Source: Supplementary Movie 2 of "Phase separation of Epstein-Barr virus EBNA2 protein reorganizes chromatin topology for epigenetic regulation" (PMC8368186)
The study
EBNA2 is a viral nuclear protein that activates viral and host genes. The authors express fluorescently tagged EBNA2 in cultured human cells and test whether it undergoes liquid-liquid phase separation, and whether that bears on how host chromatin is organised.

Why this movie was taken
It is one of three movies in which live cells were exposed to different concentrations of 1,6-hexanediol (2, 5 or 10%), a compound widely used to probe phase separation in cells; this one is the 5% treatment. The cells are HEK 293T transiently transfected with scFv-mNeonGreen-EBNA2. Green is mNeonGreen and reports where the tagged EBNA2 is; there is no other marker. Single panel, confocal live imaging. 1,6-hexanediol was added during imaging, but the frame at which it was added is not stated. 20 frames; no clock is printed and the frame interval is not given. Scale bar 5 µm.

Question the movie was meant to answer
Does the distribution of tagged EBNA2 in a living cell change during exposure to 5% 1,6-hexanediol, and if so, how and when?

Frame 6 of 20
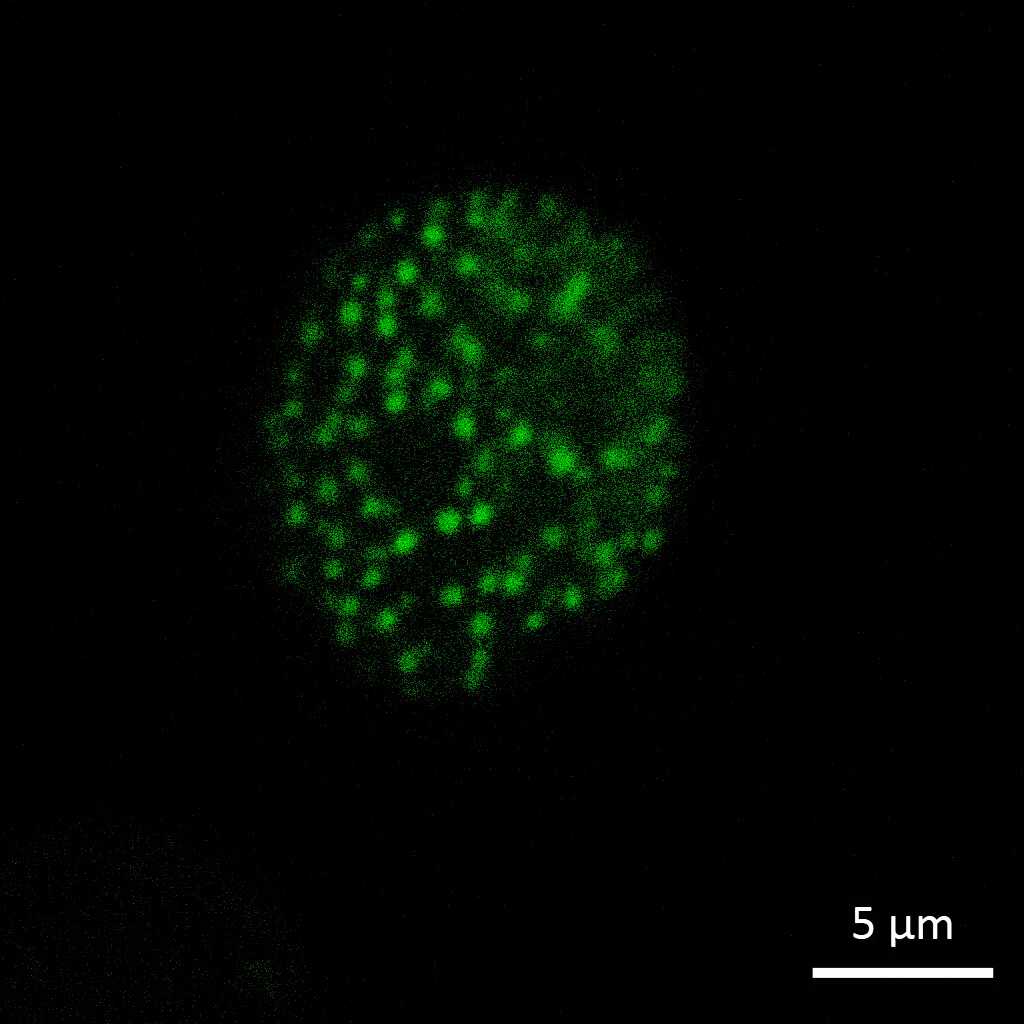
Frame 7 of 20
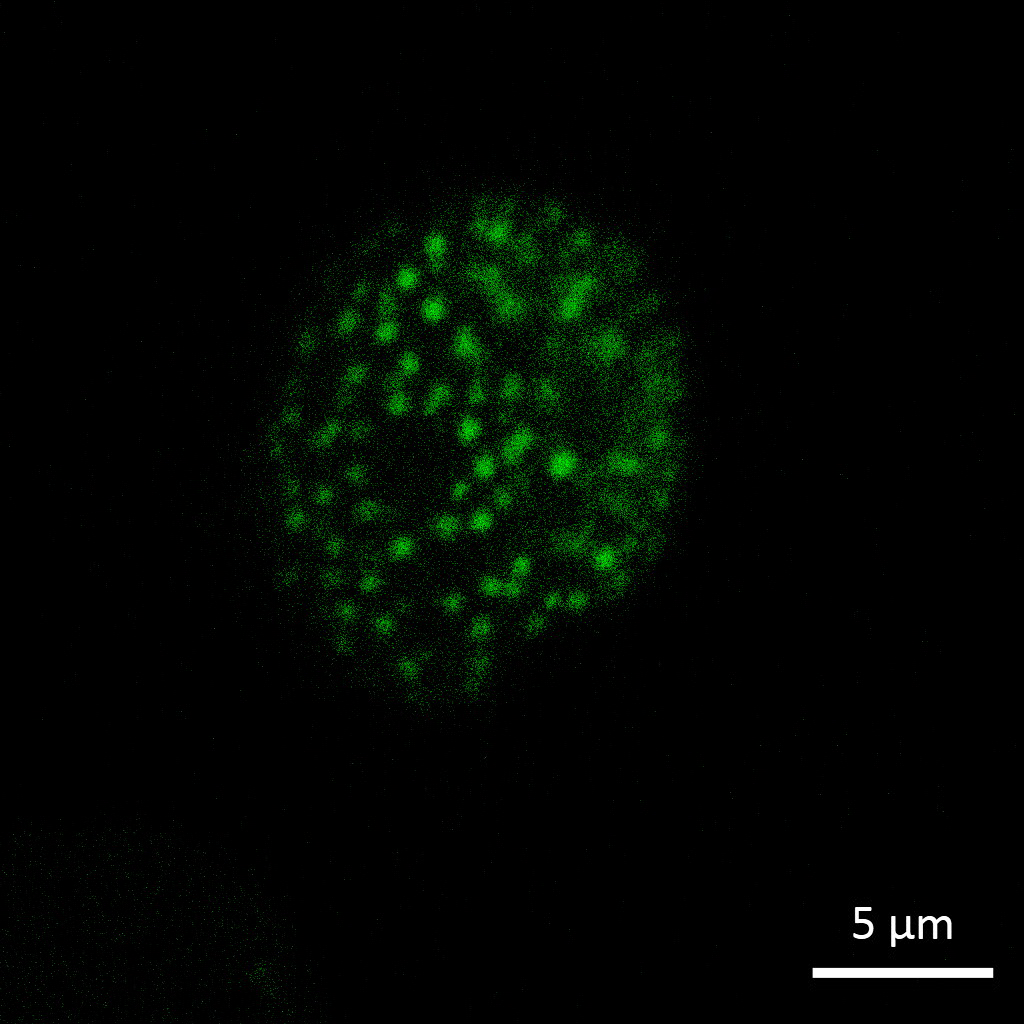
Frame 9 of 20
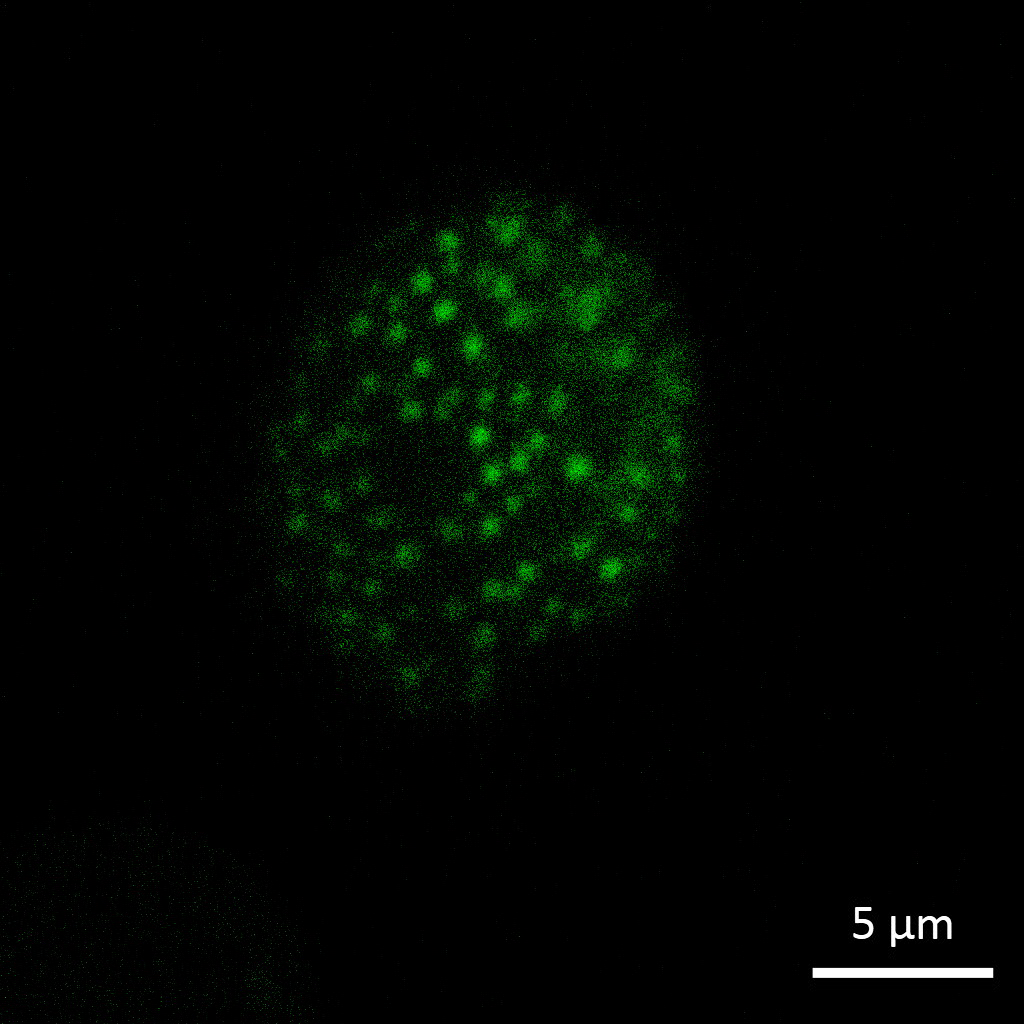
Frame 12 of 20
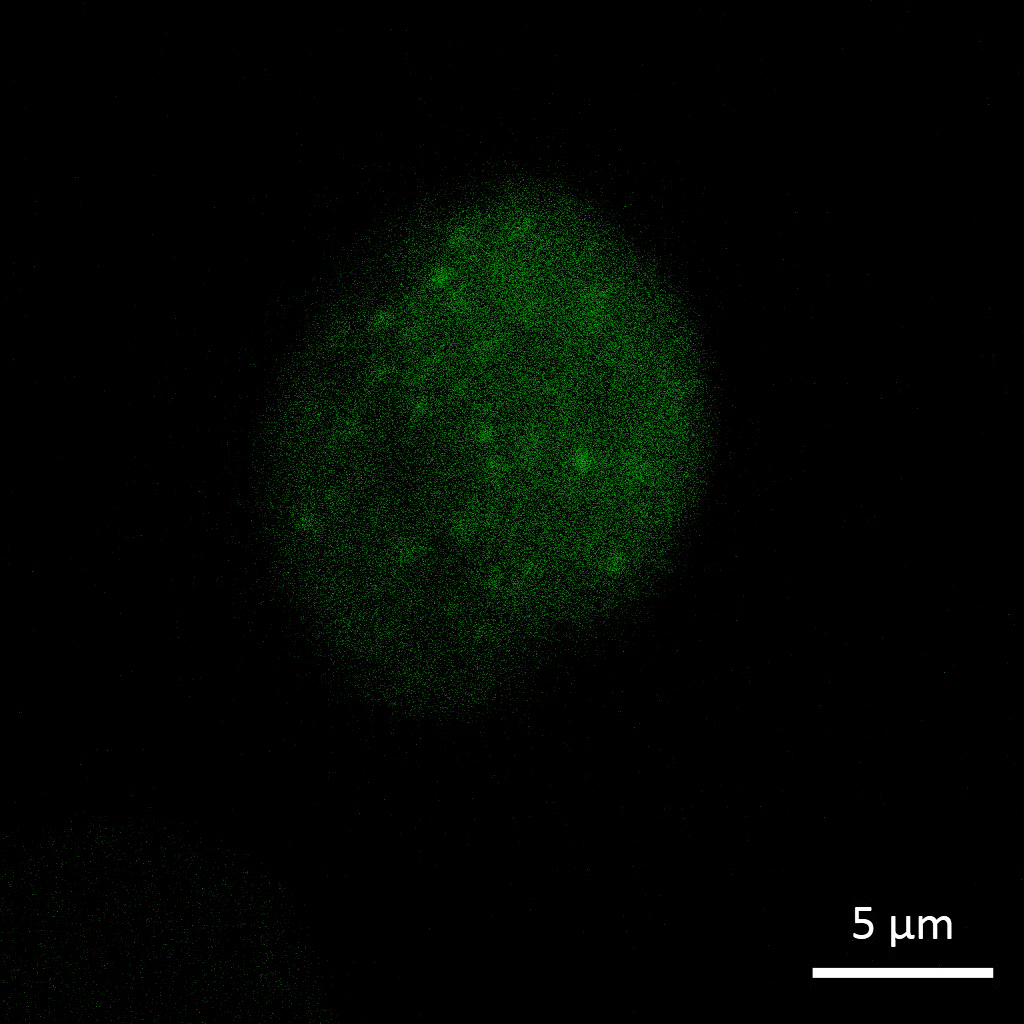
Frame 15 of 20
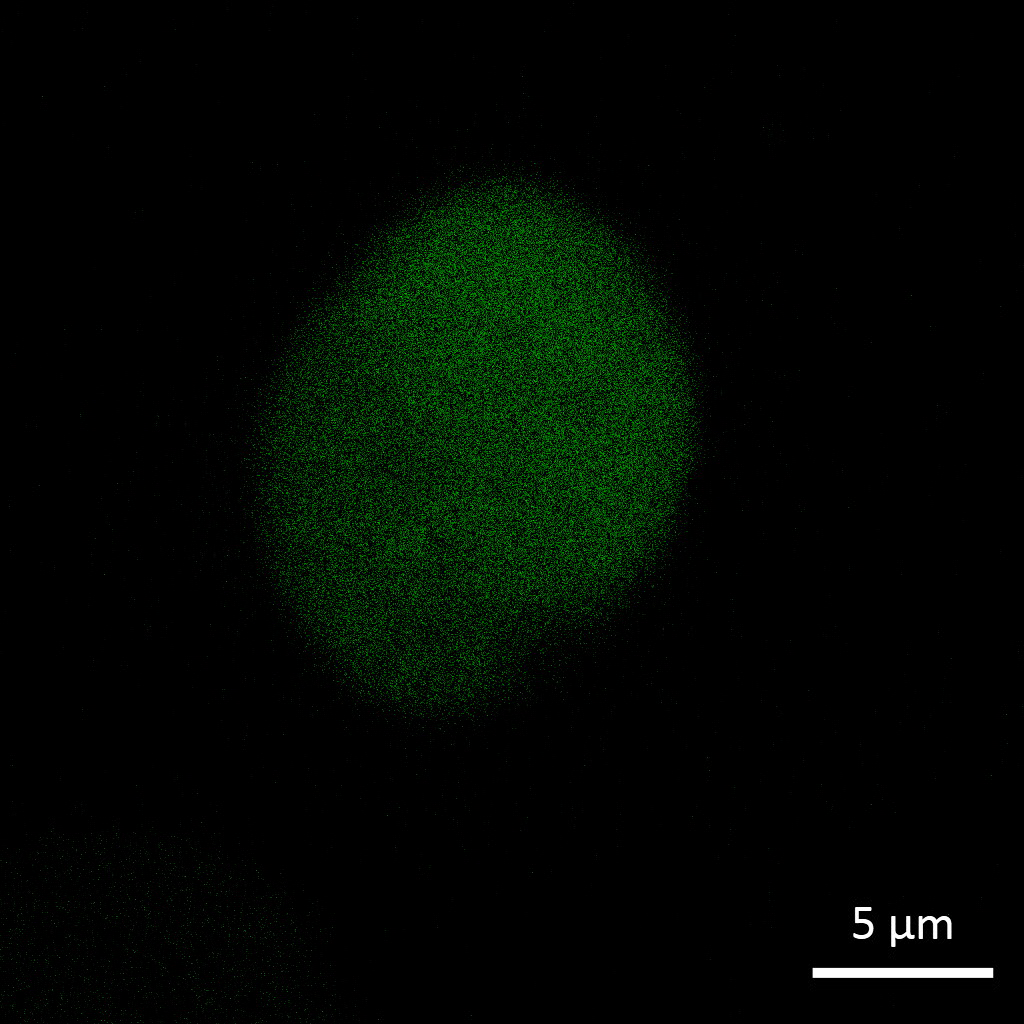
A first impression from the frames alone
Foci appear to melt by losing contrast at nearly constant size and place, rather than shrinking, moving or merging. In the frames, foci of frames 10 to 12 fade at their old sites, and the surviving ones look as wide as before while the pool rises around them. A droplet eroding from its surface should get smaller at near-constant brightness. Fading throughout its volume instead suggests that EBNA2 partitioning falls inside a site that persists, for example a chromatin-bound scaffold or a cluster of RBPJ-bound loci that loses its EBNA2. This reading is inference: the foci are only a few resolution widths across, so blur could hide shrinkage, and a loose gel or a droplet weakened throughout would look alike.

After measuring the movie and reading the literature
EBNA2 foci fade and narrow together
In one nucleus treated with 5% 1,6-hexanediol, the spots of the viral protein EBNA2 fade in place and also narrow a little, and the movie cannot tell whether anything stays behind where they were.

What needed testing was whether EBNA2 foci lose brightness without losing width, and whether a scaffold stays behind. The second cannot be tested: nothing but EBNA2 is labelled. The first came out mixed.

The fading itself is plain. In one nucleus, 40 isolated foci followed as a stack lose contrast from 57 to 17 between frames 10 and 12 while the local pool rises from 26 to 47. Foci stay within about 0.1-0.14 µm of their places, part of it localisation noise, and by frame 14 the old sites are at noise. Total signal does not fall.

Width is harder, because fits to fading, noisy spots narrow by themselves. Real frame-10 pixels faded to the observed contrast gave a sigma of 7.43±0.18 px at frame 11; the real value was 6.61, about 11% narrower. At frame 12 real and control agree within large errors. Simulated foci with realistic motion place frame 11 (ratio 0.88) on a model in which half the log contrast loss is shrinkage (0.88-0.90), between pure fading (0.97-0.99) and pure shrinkage (0.81-0.84). Frame 12 (0.83) argues against pure shrinkage (0.58-0.65). Against this, the few foci that can be fitted singly lean towards shrinkage (5 of 40, ratio 0.79; 8 of 40, 0.74). The other two movies also lose their foci, but their widths do not agree on one model: in movie 1 the stack favours fading and the single foci a mixture; in movie 3 frame 14 fits some shrinkage and frame 15 fading.

So 'nearly constant size' is not confirmed, and 'fades rather than shrinks' becomes 'fades and narrows modestly'. A small droplet whose cohesion weakens throughout would do this, without a scaffold; that is inference. The authors' Fig. 4d shows ATAC foci largely lost as well after hexanediol, under different conditions. The nearest paper opened, PMC9758202, shows that hexanediol lowers enrichment in a condensate and at clustered chromatin sites alike, so the movie could not decide between them. Frozen chromatin in 5% hexanediol (PMC7898662) is an ordinary reason for foci to keep their places.

The paper plots puncta number (Fig. 2e) and, in the passages searched, not width against brightness. What is left as new is a small description from one nucleus per dose, near the resolution limit, with unknown frame time and some focus drift.

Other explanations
1. Persistent chromatin-bound scaffold or RBPJ cluster that loses EBNA2: about 12%. For: fading near fixed sites. Against: the needed test (a scaffold label) cannot be run here; the excess narrowing at f11 is not predicted; green residual is at noise by f14, silent on an unlabelled scaffold; the authors' Fig. 4d shows ATAC foci largely lost too, though at 2%, 20 min, fixed cells.
2. Mostly erosion at near-constant density: about 13%. For: paired per-focus widths, movie 3 f14. Against: main f12 ratio 0.83 against 0.58-0.65, and movie 1 stack. Asynchronous erosion gives f11 stack sigma 5.54±0.14 px against real 6.61, but that run used less motion than is real.
3. Pure fading with all narrowing due to fit bias: about 8%. Main f12 agrees; main f11 and movie 3 f14 lie below the fade control.
4. Focus drift or tilt as the main cause of narrowing: about 7%. The plane moves in f1-f8 and left foci dim before the pool rises; outline and centroid are nearly stable f9-f13, but width was already falling f9-f10.
5. Motion within a scan hiding shrinkage: not testable, frame time unknown.

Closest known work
Nearest: PMC9758202 (opened). Hexanediol lowers enrichment both in a condensate (DDX4) and at clustered chromatin sites (HP1 chromodomain) and cannot discriminate them. Same: enrichment in foci falls. Left as new: only the width-versus-contrast description for EBNA2, in one nucleus.
PMC12084347 (opened): hexanediol raises FUS saturation concentration and reduces droplet area in vitro.
PMC7898662 (opened): 5% hexanediol dissolves Cajal bodies and MED14/RPB1 foci and freezes chromatin in living cells; an ordinary reason for foci to stay near their places.
PMC7985322 (opened): dimerizer-triggered FUS dissolution in cells, condensate signal falls as dilute signal rises.
PMC8351520 (opened): EBNA2 and hexanediol, splicing readout.
PMC8369800, PMC10366532 (not opened; search results only).

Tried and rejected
Raw widths of surviving foci (426, 362, 316, 225 nm for f10-f13) suggested steady shrinkage; much of that fall appears when real pixels are simply faded. My first draft then said fading clearly dominates; withdrawn, because those simulations used too little motion and, for movies 1 and 3, the wrong noise table, and the matched rerun supports a mixture. 'Movies at 2% and 10% behave alike' also withdrawn. Bleaching, saturation, duplicate frames rejected. Failed runs: a check returned nothing, a check crashed; both rerun.

